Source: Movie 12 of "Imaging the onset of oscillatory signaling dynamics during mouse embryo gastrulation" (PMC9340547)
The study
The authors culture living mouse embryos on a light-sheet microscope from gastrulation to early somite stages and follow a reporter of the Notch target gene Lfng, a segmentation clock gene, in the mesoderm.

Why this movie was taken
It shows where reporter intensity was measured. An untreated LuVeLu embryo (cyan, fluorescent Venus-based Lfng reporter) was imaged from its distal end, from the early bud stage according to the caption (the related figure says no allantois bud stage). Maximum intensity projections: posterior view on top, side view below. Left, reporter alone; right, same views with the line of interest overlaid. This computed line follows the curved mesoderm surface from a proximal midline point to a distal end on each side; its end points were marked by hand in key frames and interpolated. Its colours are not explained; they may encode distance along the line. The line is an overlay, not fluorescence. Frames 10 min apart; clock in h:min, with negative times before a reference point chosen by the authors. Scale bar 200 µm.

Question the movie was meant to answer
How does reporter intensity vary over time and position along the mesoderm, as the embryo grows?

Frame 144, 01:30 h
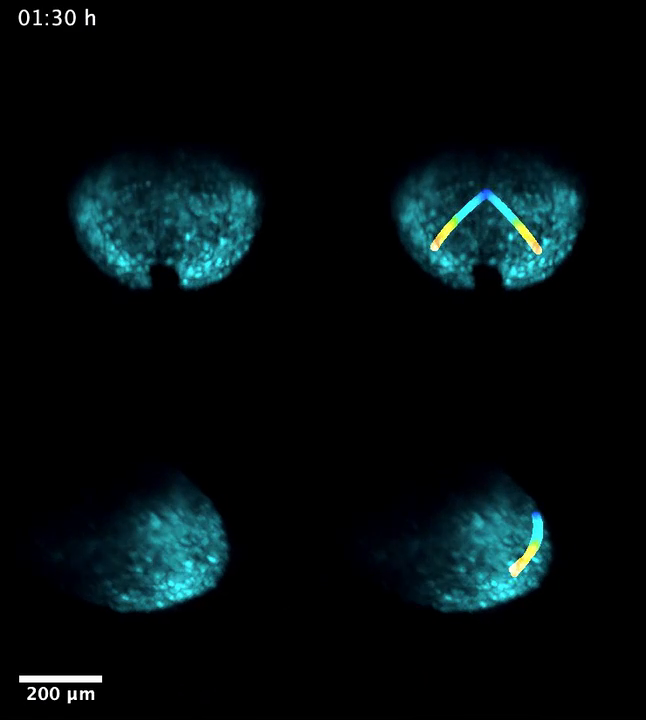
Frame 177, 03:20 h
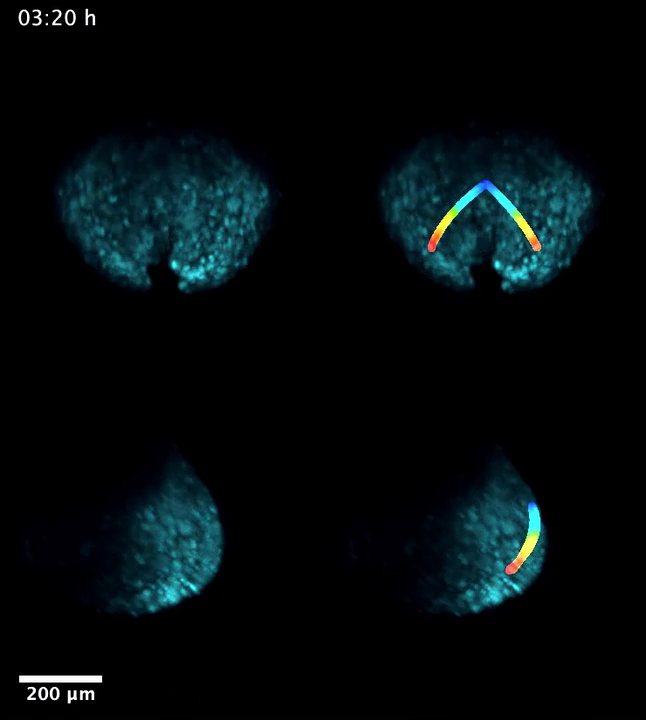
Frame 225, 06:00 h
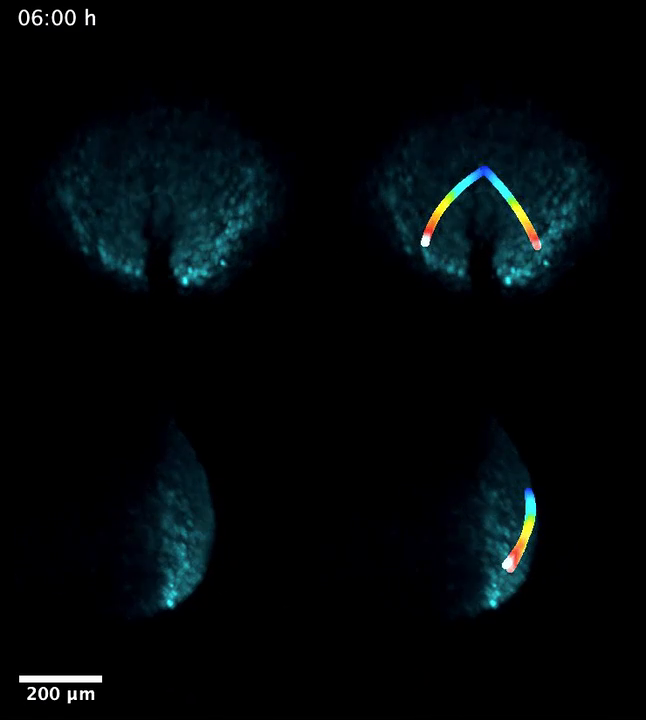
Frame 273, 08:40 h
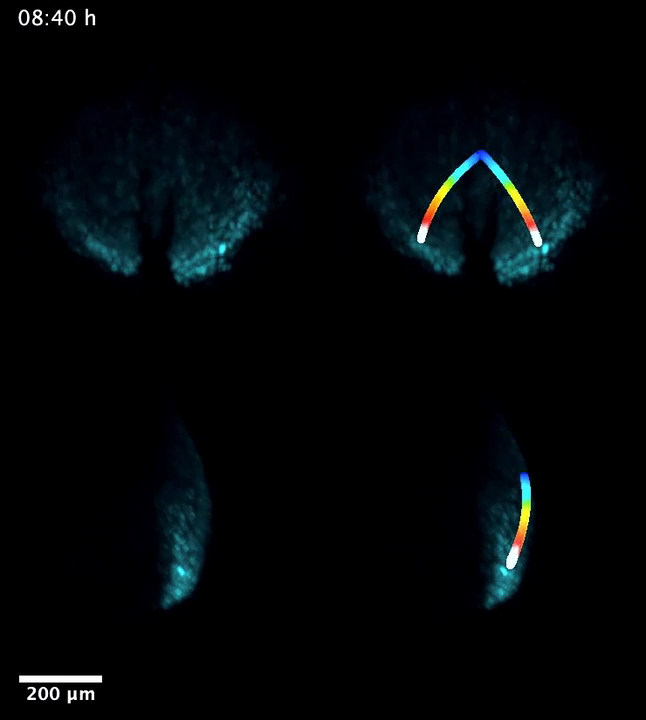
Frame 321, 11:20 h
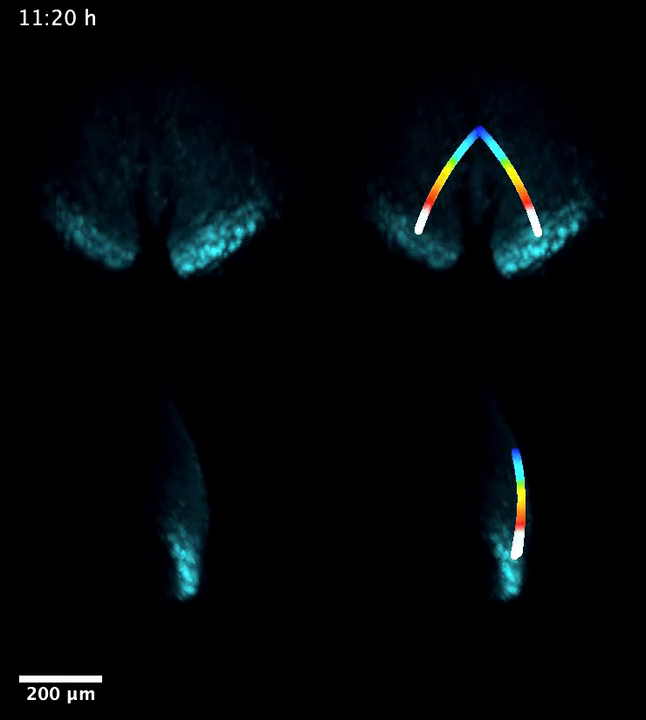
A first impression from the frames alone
Clock-like waves run through almost silent mesoderm from the first cycle, at a near-constant period of about 2.2 h. The notes record sheet crests near 00:40, 03:00, 05:15, 07:20, 09:30, 11:40 and 13:50. The interval barely changes, while mean Venus falls and the band sharpens in front. Period control therefore seems set before a sharp anterior stripe exists and before any visible boundary. In later embryos a period near two hours is established knowledge. The first two crests are shallow, so inferring a mature period from cycle one is less secure. The contact sheets alone do not resolve these small crests by eye.

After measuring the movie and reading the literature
Early embryo's clock waves keep steady time
In this mouse embryo, waves of a segmentation-clock reporter return about every 2.1 hours near their origin and about every 2.5 hours farther out, starting before body segments form; the source paper already measures and plots this.

A caution comes first: taken alone, the first two cycles of this embryo are not secure. Between -0.5 and 4.5 h they beat a noise null in only 1 of 4 line segments, and crest 2 is visible without detrending in 4 of 8 wing-segments. The case that the clock runs from cycle one rests on the whole train and on the paper's many embryos.

The train itself is clear. I recovered the authors' line from the overlay and read the reporter beneath it on the clean panel. Five of eight wing-segments show seven crests; two show six and one shows five. Near the origin they come at about 0.6, 2.8, 5.1, 7.0, 9.3, 11.1 and 13.2 h, a mean interval of 2.1 h. Five of six slopes do not differ from zero by two standard errors; one shortens by 0.08 h per cycle. Farther out the interval is 2.5 h on the right, so later crests lag more. All four segments beat the noise null over the whole record.

Two parts of the claim fail. The mesoderm is not almost silent at the first cycle: it holds 37-62% of its peak signal. And crest 1 is strong, with a 48% proximal rise; crest 2 is the faint one.

Imaging effects do not explain the train. The far anterior signal shows no raw rise at crest 1, though its detrended trace has a later shoulder. Trains recur in 4 of 4 control movies, in 7 of 9 boxes. They are missing from the one Hes7 mutant movie (0 of 2 boxes) and from the nuclear marker of Movie 11 (0 of 3). The period varies between movies, from 2.0 to 3.3 h, so 2.2 h is not general.

The interpretation is partly supported. Waves precede a sharp stripe here, and the paper shows them before the first boundary. That period control is independent of either, or that single cells oscillate, is untested.

The source paper already reports this. Fig. 5 shows this line and its kymograph, and Fig. S8 plots the wavelet phase of the same embryo's cycles. Intervals are 144 and 147 min for the first two cycles, with 133 min proximally and 153 min distally. Only a per-cycle list after wave three in one embryo is left. The finding is real, ordinary and already in print.

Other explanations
1) Crest 1 is a rebound after the pulse, not clock cycle one: about 15%. For: nearly simultaneous along the line, the trough follows the pulse, cycles 1-2 beat noise in 1 of 4 segments. Against: the crest 1-2 interval (2.0-2.33 h in the six proximal-to-mid2 wing-segments at the main setting) fits the later train, and Fig. S4 gives 144 min over n = 24.
2) Flicker or global brightness: about 2%. Against: later crests are tilted and the anterior side view falls from 23.2 to 20.95 over -0.17 to 0.83 h, with no raw rise at crest 1. Partly for: the detrended trace there has a shoulder near 1.5 h, and the total image also rises at 1 h, as expected if most signal lies in the sheet.
3) Detrending pseudo-period: about 2%. Against: raw crests, three filter widths shifting matched crests by at most 0.17 h, and the full-length null rejected in 4 of 4 segments. Partly for: some weak crests are lost at other widths (e.g. R distal near 3.7 h, R mid2 at 14 h).
4) Tissue movement or line interpolation: about 3%. Against: fixed boxes and fixed-axis kymographs show the crests; the nuclear marker of a different embryo does not. There is no nuclear channel in this embryo, so it cannot be excluded directly.
5) Strong period drift: about 5%. Against: slopes of at most -0.083 h per cycle. For: one of six slopes exceeds two standard errors and mid1 ridges fall about 12%.

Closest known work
PMC9340547 (the source paper, opened): same line, same waves, same early period and gradient, same method, over more embryos. What is left as new: only a per-cycle interval list after wave three for one embryo. PMC4803185 (opened; zebrafish single tailbud cells): cells oscillate autonomously and more slowly than tissue; different animal and stage, relevant only to the untested single-cell question. Abstracts only, not opened: PMC5869006 (synchronous Hes7 waves in ES-derived mouse tissue), PMC2739441 and PMC2680047 (cyclic genes, 2 h Sprouty4 cycles in mouse presomitic mesoderm). Chick and zebrafish onset studies (Jouve 2002; Riedel-Kruse 2007) are known here only as cited by the source paper.

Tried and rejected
Tested: global flicker, detrending width, AR1 null over the whole train and over cycles 1-2, left-right agreement, fixed boxes, nuclear marker, Hes7 mutant with background subtraction, period trend with standard errors. CORRECTIONS to my first version: in a check I typed R mid1's last crest as 13.33 h; it is 13.67 h, and a check recomputes the interval (2.14 h) and slope (-0.005). I also wrote 'seven crests on both wings' without counts; it is 5 of 8 wing-segments. I said the anterior signal was merely smooth; its detrended shoulder is now stated. The Hes7 comparison, first only an SD, is now a null test. Movie 11's end time of 19:30, first assumed, is confirmed from the frame label. Not passing: Movie 4 posterior box (p = 0.107) and Movie 11 box 210-230 (p = 0.175). Saturation reaches about 10% of lit pixels in the pulse and is about 1% or less after 0 h. The first frame-splitting pass gave one spurious frame and was replaced by every third frame; other movies use linear time interpolation. Cannot be run here: raw unprojected intensity, single-cell tracks, normalisation to a nuclear marker in this embryo.

